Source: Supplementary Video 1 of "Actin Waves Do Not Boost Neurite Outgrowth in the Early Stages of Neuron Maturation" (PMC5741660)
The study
The authors use long-term live imaging and super-resolution microscopy of young rat hippocampal neurons in culture to study the actin cytoskeleton in neurites (the processes growing from the cell body, or soma) and in growth cones, the structures at neurite tips.

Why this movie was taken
It is part of the basic description of actin behaviour in untreated neurons, 1-2 days in vitro, from postnatal Wistar rats, plated on Matrigel/laminin. The cells express mCherry-LifeAct, which labels filamentous actin; brighter grey means more signal. Single panel, widefield epifluorescence, 37°C. The printed clock (h:min:s) runs from 00:00:00 to 07:32:00; the caption says about 8 h with images every 5 s, but the clock and number of distinct frames suggest a longer interval in this file, so rely on the clock. Scale bar 20 µm.

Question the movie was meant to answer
How is filamentous actin distributed along the neurites and at their tips over several hours, and do its distribution, the shape of the tips or the neurite length change?

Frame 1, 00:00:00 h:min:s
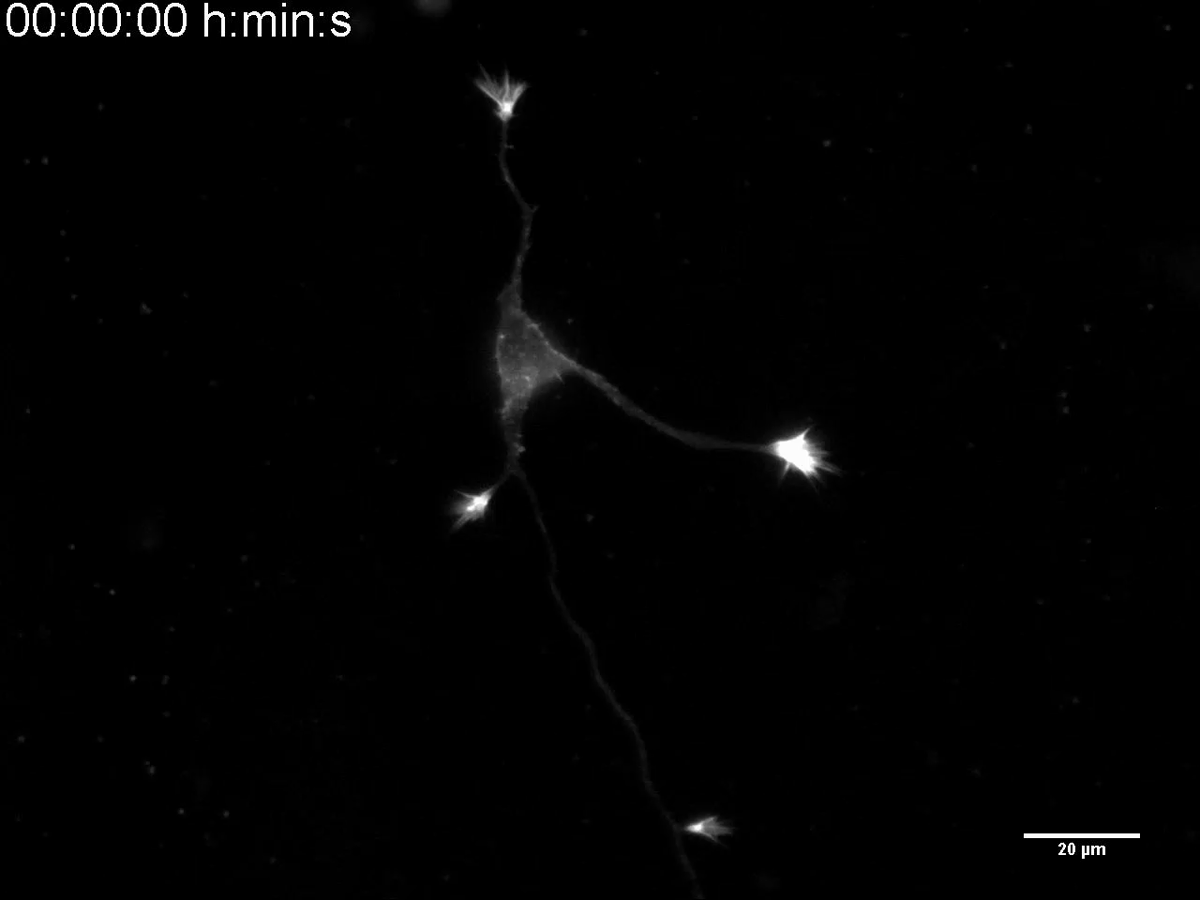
This young hippocampal neuron is concentrating its filamentous actin at the ends of its processes. The LifeAct signal is by far strongest in four fan-shaped growth cones, while the shafts are dim and the soma shows only a faint haze with small puncta and a slightly brighter edge.

In growth cones generally, actin polymerises at the leading edge, building bundled filopodia and sheet-like lamellipodia, while myosin and filament turnover carry actin rearward. Adhesion to laminin can couple that flow to the substrate, and microtubules advance behind it to consolidate new shaft. Advance, pause or retraction depends on the balance.

Here, spiky filopodia radiate from every cone, so all four look actively organised, although one frame cannot show whether they are advancing. The cone on the thick, unbranched neurite is the richest in F-actin, but its centre is saturated. The process at the opposite end of the soma from the upper neurite splits into a short branch with its own cone and a thin shaft of at least 80 µm, which bears a side branch and leaves the field. That shaft is probably the axon, though no axonal marker confirms it.

The recording will test whether this tip-weighted actin persists, shifts between tips or appears along shafts, and whether neurite length follows.

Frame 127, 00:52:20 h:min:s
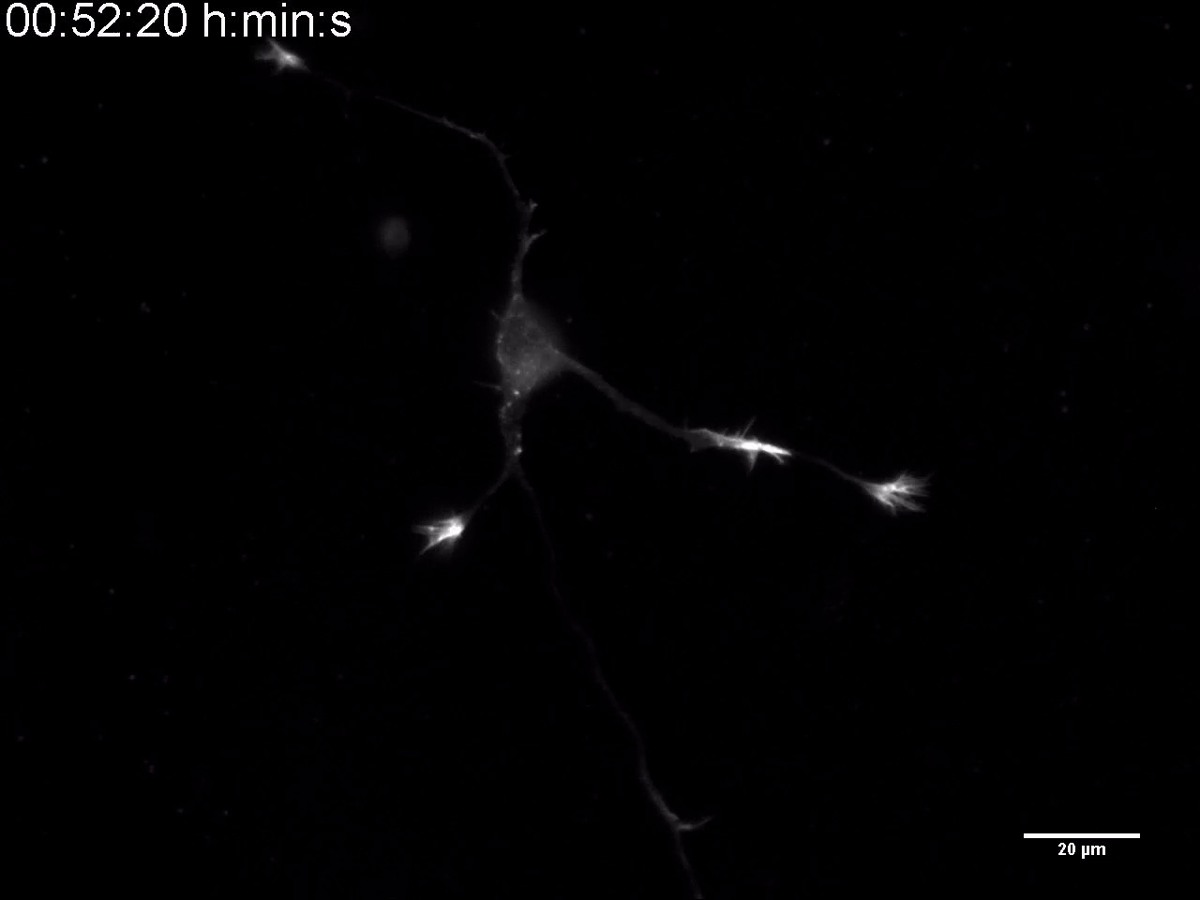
The neuron is now sending actin waves, growth cone-like patches of filaments, out along its shafts, so the dim shafts at the start were only a quiet phase. In the thick neurite, one spiky LifeAct patch leaves the soma by about 8 min, is mid-shaft by 17 min and fuses with the growth cone at 22–23 min. A second gathers near the soma at about 40 min and is now well along the shaft. Each covers roughly 2 µm/min.

In other work, such waves move by directional filament assembly and disassembly with adhesion to the substrate, carrying actin and regulators outward. Probably the same happens here. The upper neurite started even earlier: a patch already trails its cone at 3 min and merges with it by about 10 min. A second wave there fades at the bend around 27 min, and a third, leaving at 33 min, reaches the faint tip at about 50 min and brightens it.

The upper neurite roughly doubles in length and bends sharply. The thick neurite's tip pulls back about 10 µm just before the first fusion, then regrows to nearly 20 µm beyond its start by 46 min, and is slipping back again as the second wave nears. The short branch gains several micrometres. The side branch on the long shaft loses its cone within about 17 min, so the tips behave independently.

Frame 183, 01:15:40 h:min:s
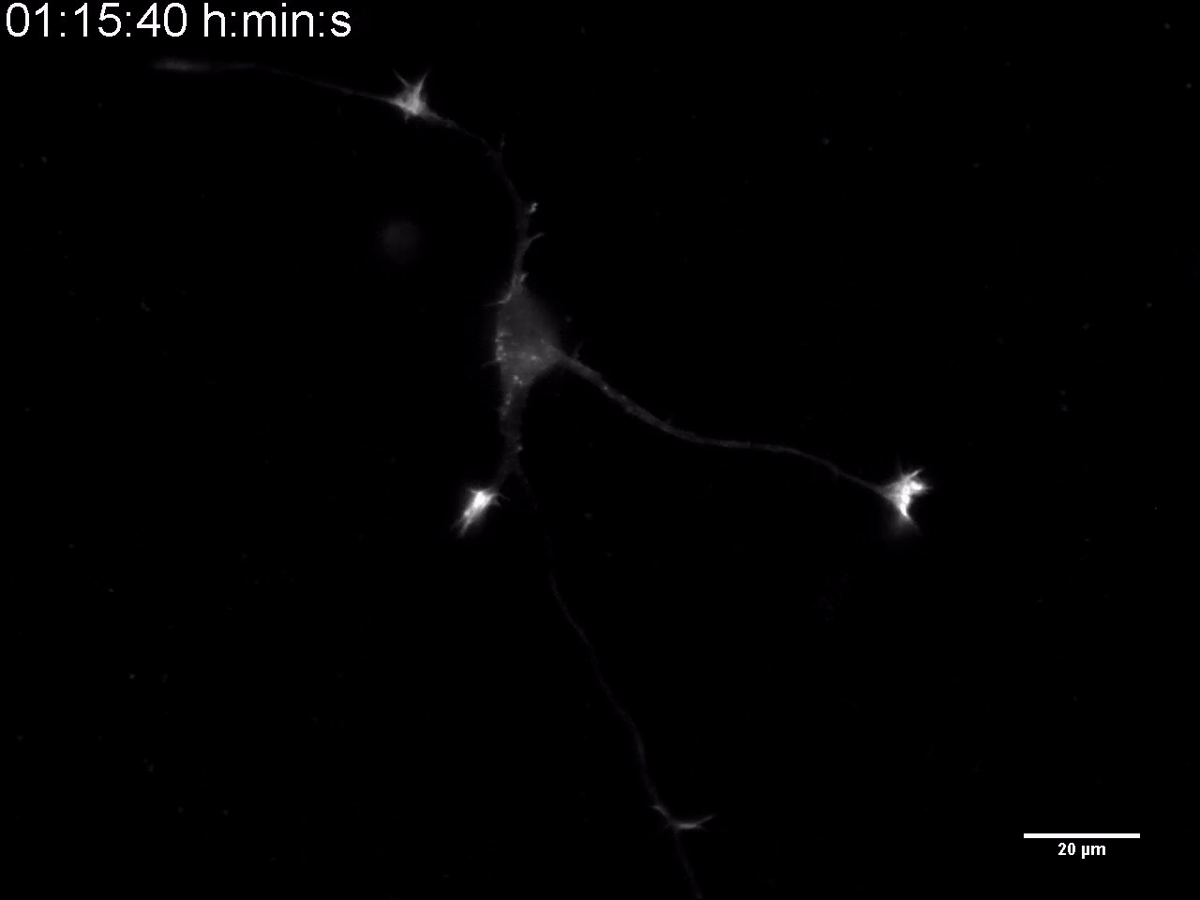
The thick neurite pulls its tip back as the second actin wave arrives, then regrows. By 56 min its growth cone has retracted roughly 10 µm toward the wave, and by 58 min the two have fused into one bright, spiky cone, with the tip about 16 µm short of its earlier maximum. This cone then advances at about 1 µm/min, regaining its former position with little net gain. The first wave's fusion was preceded by a similar pullback, which supports a retract-then-regrow cycle. In other hippocampal neurons the tip likewise retracts while a wave travels outward and grows once the two merge (PMC5372798). Probably the wave briefly shifts the balance toward contraction, then resupplies the cone with actin and regulators.

In the upper neurite, patches near the base give way to a wave travelling outward at roughly 2 µm/min from about 65 min. Its tip has meanwhile extended about 20 µm before this wave arrives; its dimming may partly be defocus.

The short branch seems to run the same cycle: its cone shortens by about 8 µm between 57 min and 01:05 while filaments reach it from the fork at about 01:00, and it stays rich in F-actin throughout.

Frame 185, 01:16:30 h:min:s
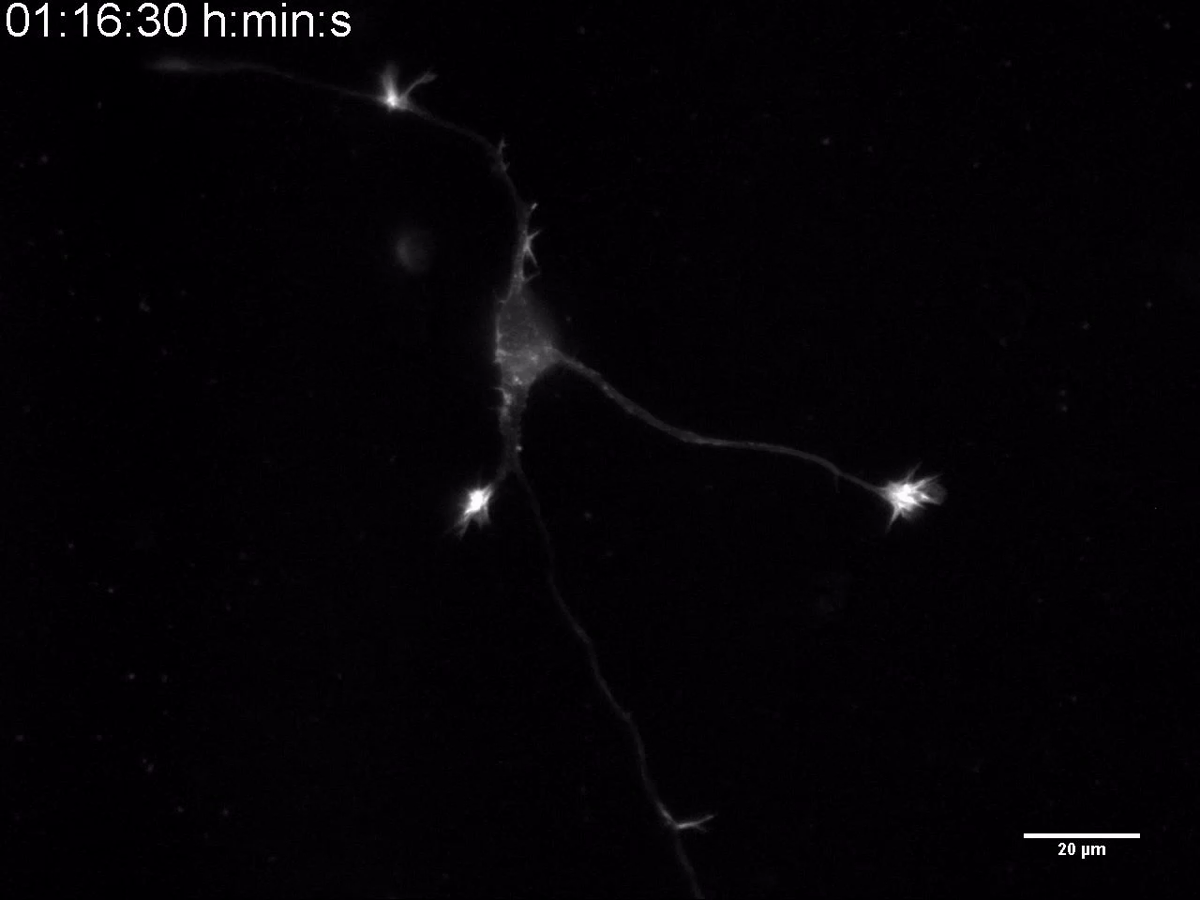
The actin wave in the upper neurite keeps travelling toward the tip, and the growth cones reshape within less than a minute. The LifeAct patch's bright core shifts about 3.5 µm outward and becomes more compact, leaving a forked filopodium trailing behind it. That is faster than its earlier average of about 2 µm/min, but part of the shift is probably filaments rearranging within the patch. The tip ahead has barely moved, so any pullback linked to this wave has not begun.

In the thick neurite, the cone's front protrudes nearly 3 µm as a faint veil, probably a lamellipodium, between new spikes. Its neck stays put, so this is protrusion without shaft elongation. The short branch's cone splays its filopodia but gains no length.

Near the soma, the upper neurite sprouts forked filopodia, which may precede another wave, though no advancing patch is visible yet. The shafts and soma look brighter throughout, but so do background specks, so this is probably focus or exposure rather than added F-actin.

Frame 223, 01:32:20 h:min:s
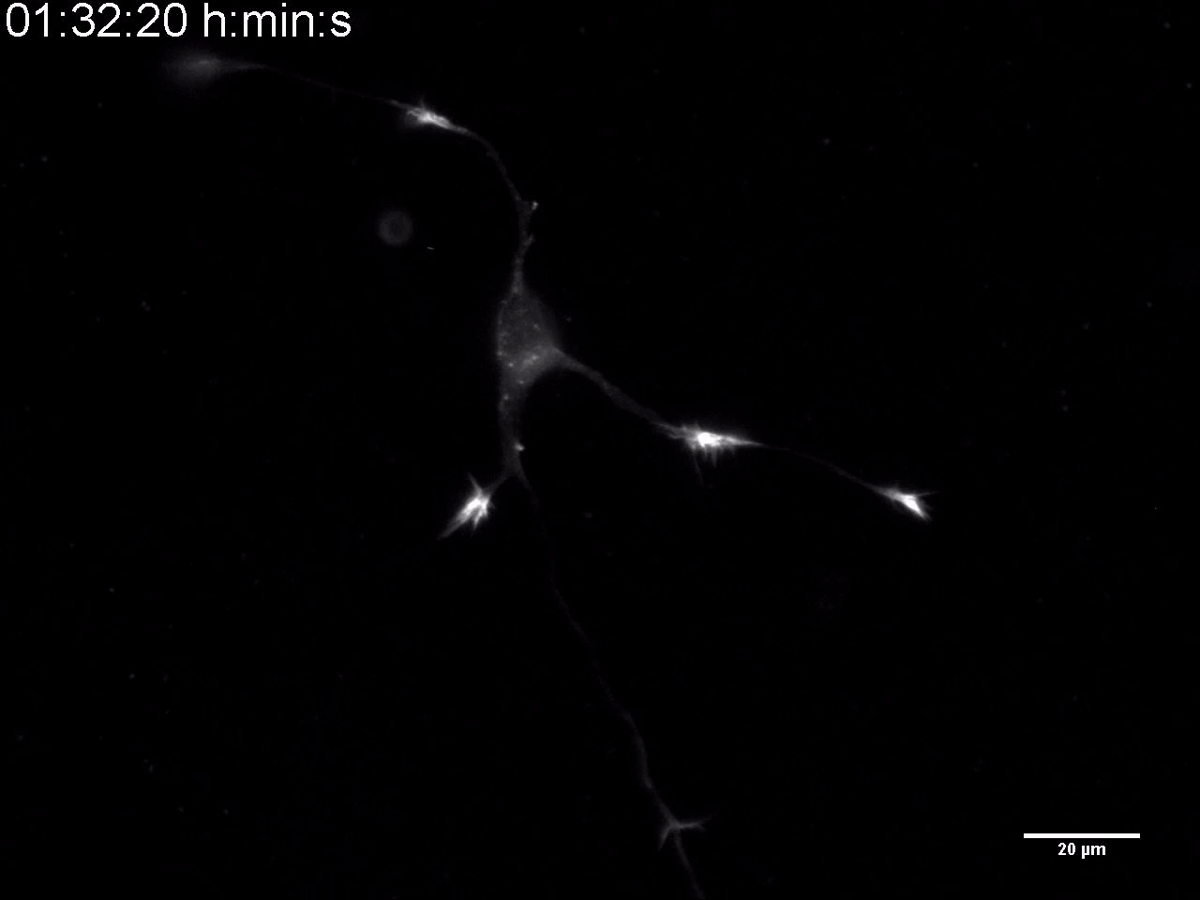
The neuron launches two new actin waves almost together, and the upper neurite completes the retract-then-regrow cycle that was still pending. Its tip draws back about 12 µm as the earlier wave approaches, the two merge between 01:26 and 01:30, and the brighter cone then advances several micrometres. The tip yields before contact, so its retraction is not caused by the patch physically reaching it; probably contractility or adhesion changes ahead of the wave.

Behind it, the forked filopodia near the soma did precede a wave: a compact LifeAct patch gathers there by 01:19 and travels outward at about 2 µm/min. Two waves can thus share one neurite. The thick neurite's wave starts alongside it, slows while fanning out filopodia, then speeds up to about 2 µm/min, perhaps as adhesions turn over.

The thick neurite's cone narrows from a fan to a wedge with little change in length; its wave has yet to arrive. The short branch reshapes without clear growth, and the putative axon shows only weak, transient patches.

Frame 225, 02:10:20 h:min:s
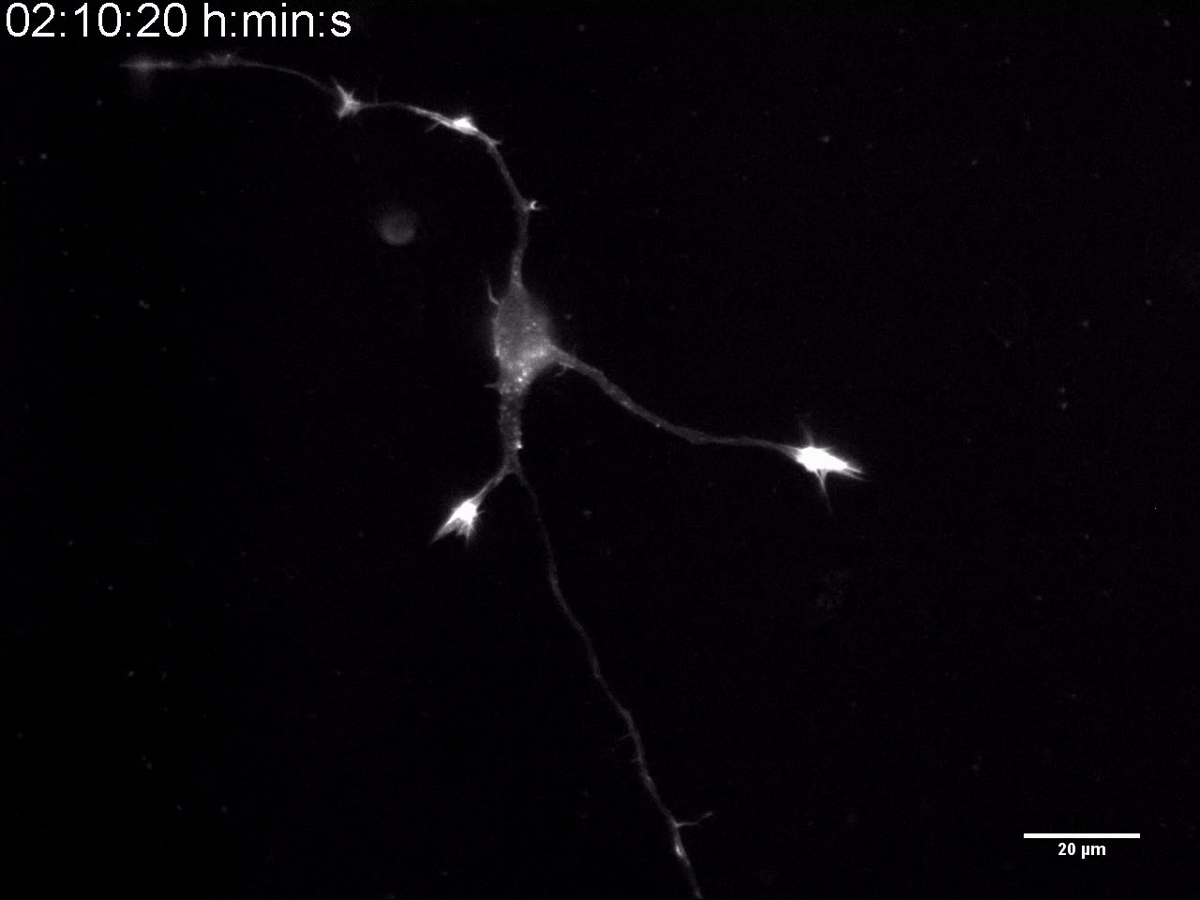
The neuron has probably delivered the thick neurite's wave to its growth cone, because the LifeAct patch and the narrow cone have given way to one large, saturated cone with a patch-free shaft behind it. Its tip lies about 13 µm nearer the soma, as expected for the pullback of the retract-then-regrow cycle. No frames cover the 38 min since 01:32, which is about one full cycle, so this cone may reflect a later wave, and whether regrowth has begun is unknown. The once thread-like shaft ahead of the wave is now thicker, perhaps because passing waves widen the neurite and let in more microtubules, as in other hippocampal neurons (PMC4805541); brighter signal throughout may exaggerate this.

The upper neurite again carries two patches, about 20 µm apart. Both are probably newer than the waves seen before the gap, though the outer one could be a stalled wave. The dim tip lies roughly 10 µm farther out, so here the neurite has gained length.

New filopodia line the soma and the thick neurite's base, but no wave has formed there. The short branch advances only 2–3 µm, and the putative axon shows only a small patch.

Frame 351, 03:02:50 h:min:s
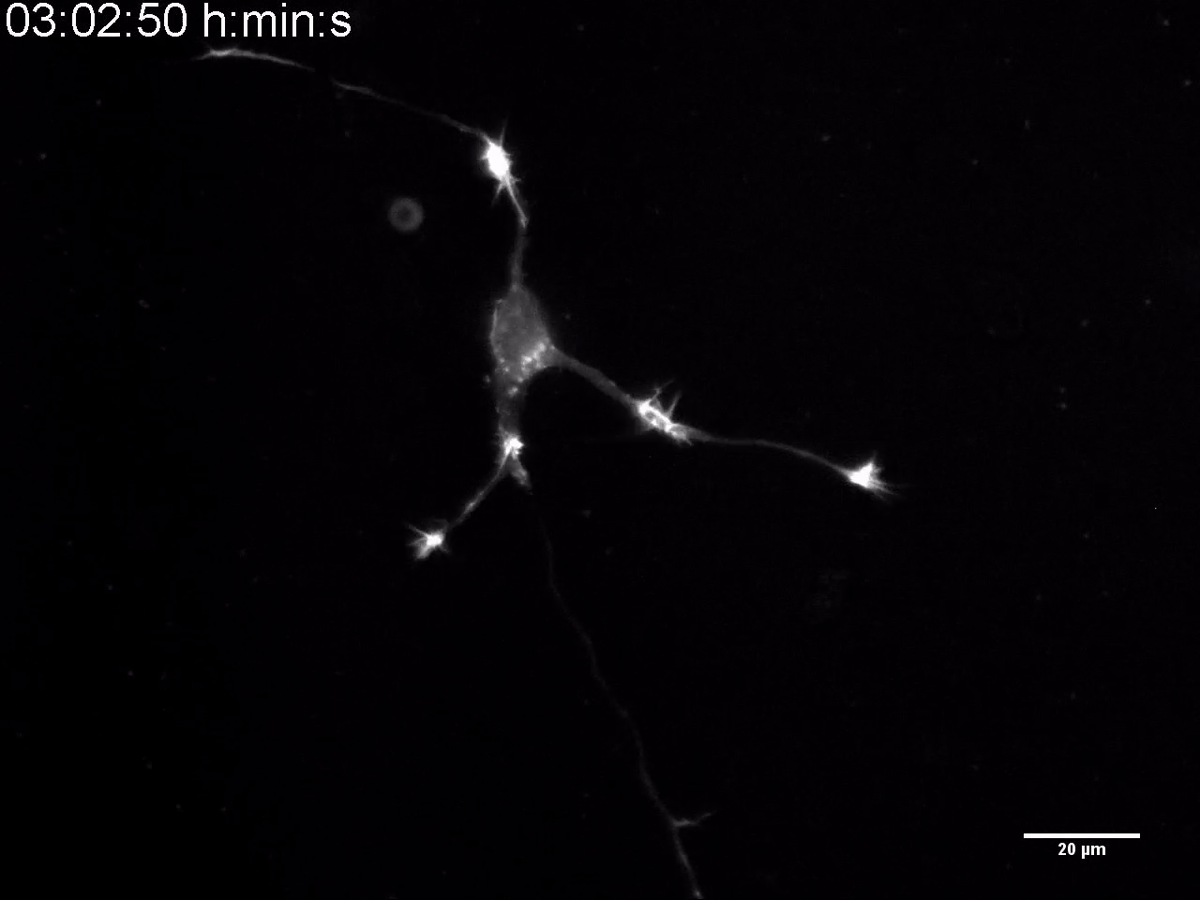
The neuron runs a full retract-then-regrow cycle in its thick neurite and starts another. After the earlier fusion, its growth cone regrows about 11 µm by 02:30. As a new actin wave nears it, the tip pulls back about 20 µm, and by 02:41 the two have become one cone. The tip then advances at roughly 0.7 µm/min. It peaks at about 03:01 some 6 µm short of its 02:30 maximum, so the cycle does not add length. The next wave is already on the shaft.

The upper neurite launches waves more often. Its two patches merge by 02:17 and this wave reaches the tip by about 02:33; another arrives at about 02:40 and a third at about 03:00. Yet the tip has lost roughly 10–13 µm, erasing the earlier gain. Wave delivery therefore does not guarantee growth; weak tip adhesion is one possible reason.

A new LifeAct patch now sits at the fork of the opposite process, touching both roots, possibly a wave about to choose a branch. The short branch has gained 4–5 µm. Along the putative axon's shaft, only small, brief patches flicker, at sites that shift toward the soma after 02:40, so no outward wave is evident there.

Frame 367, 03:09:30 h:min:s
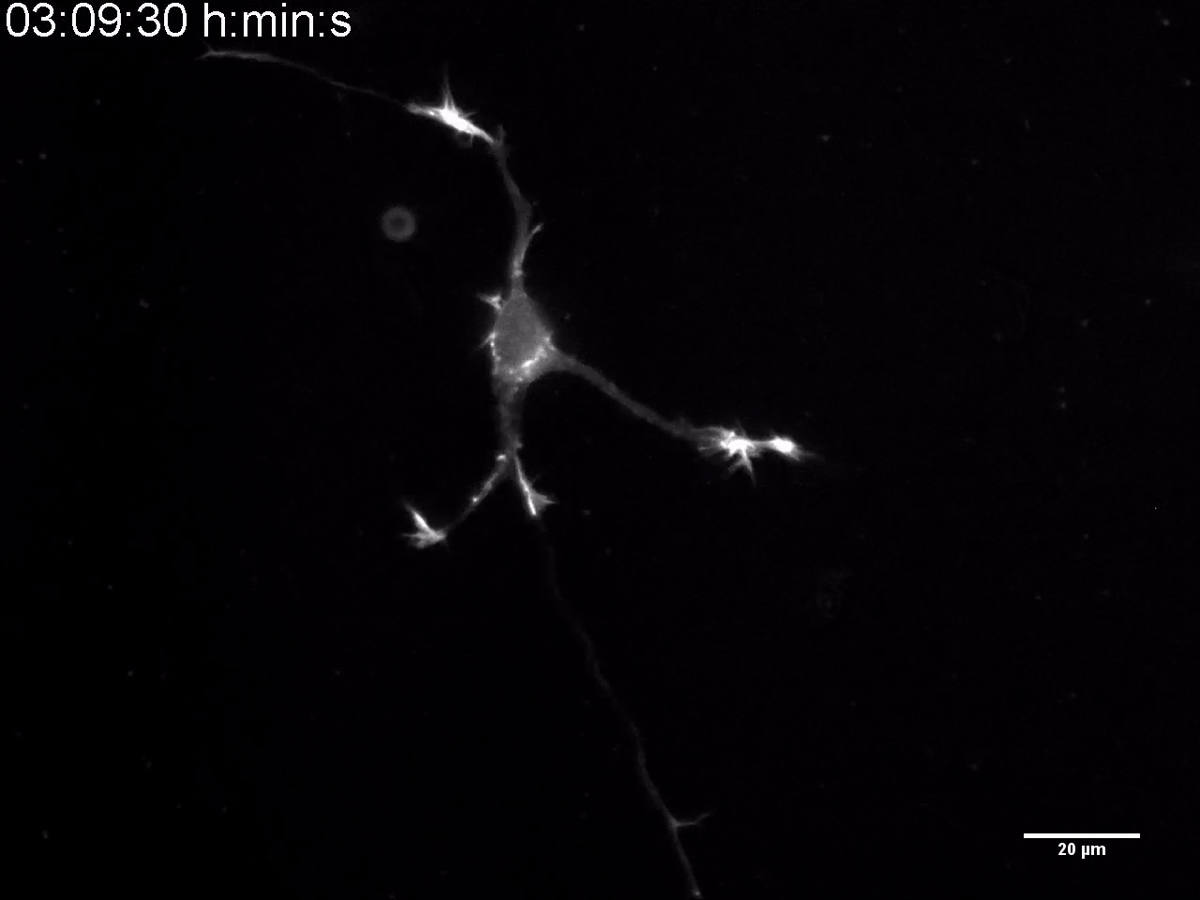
The neuron is repeating the thick neurite's pullback while the actin wave at the fork spreads mainly into the putative axon. The thick neurite's LifeAct patch travels outward at about 2 µm/min as its growth cone retracts roughly 15 µm, slowly at first and fastest in the last 2–3 minutes. Their cores, once nearly 40 µm apart, are now about 8 µm apart but still distinct. Retraction again precedes fusion, and its acceleration at short range suggests that contractility or weakened adhesion increases just ahead of the wave.

The upper wave lingers at the bend, then rounds it and accelerates, stretching along the shaft; its distant tip has not yet responded.

At the fork, filaments enter both roots. The short branch's signal fades to puncta, while a spiky patch moves several micrometres down the putative axon, so the choice was not strictly either-or. The short branch's cone splays without clear growth. New filopodia on the soma and the upper neurite's base may precede another wave.

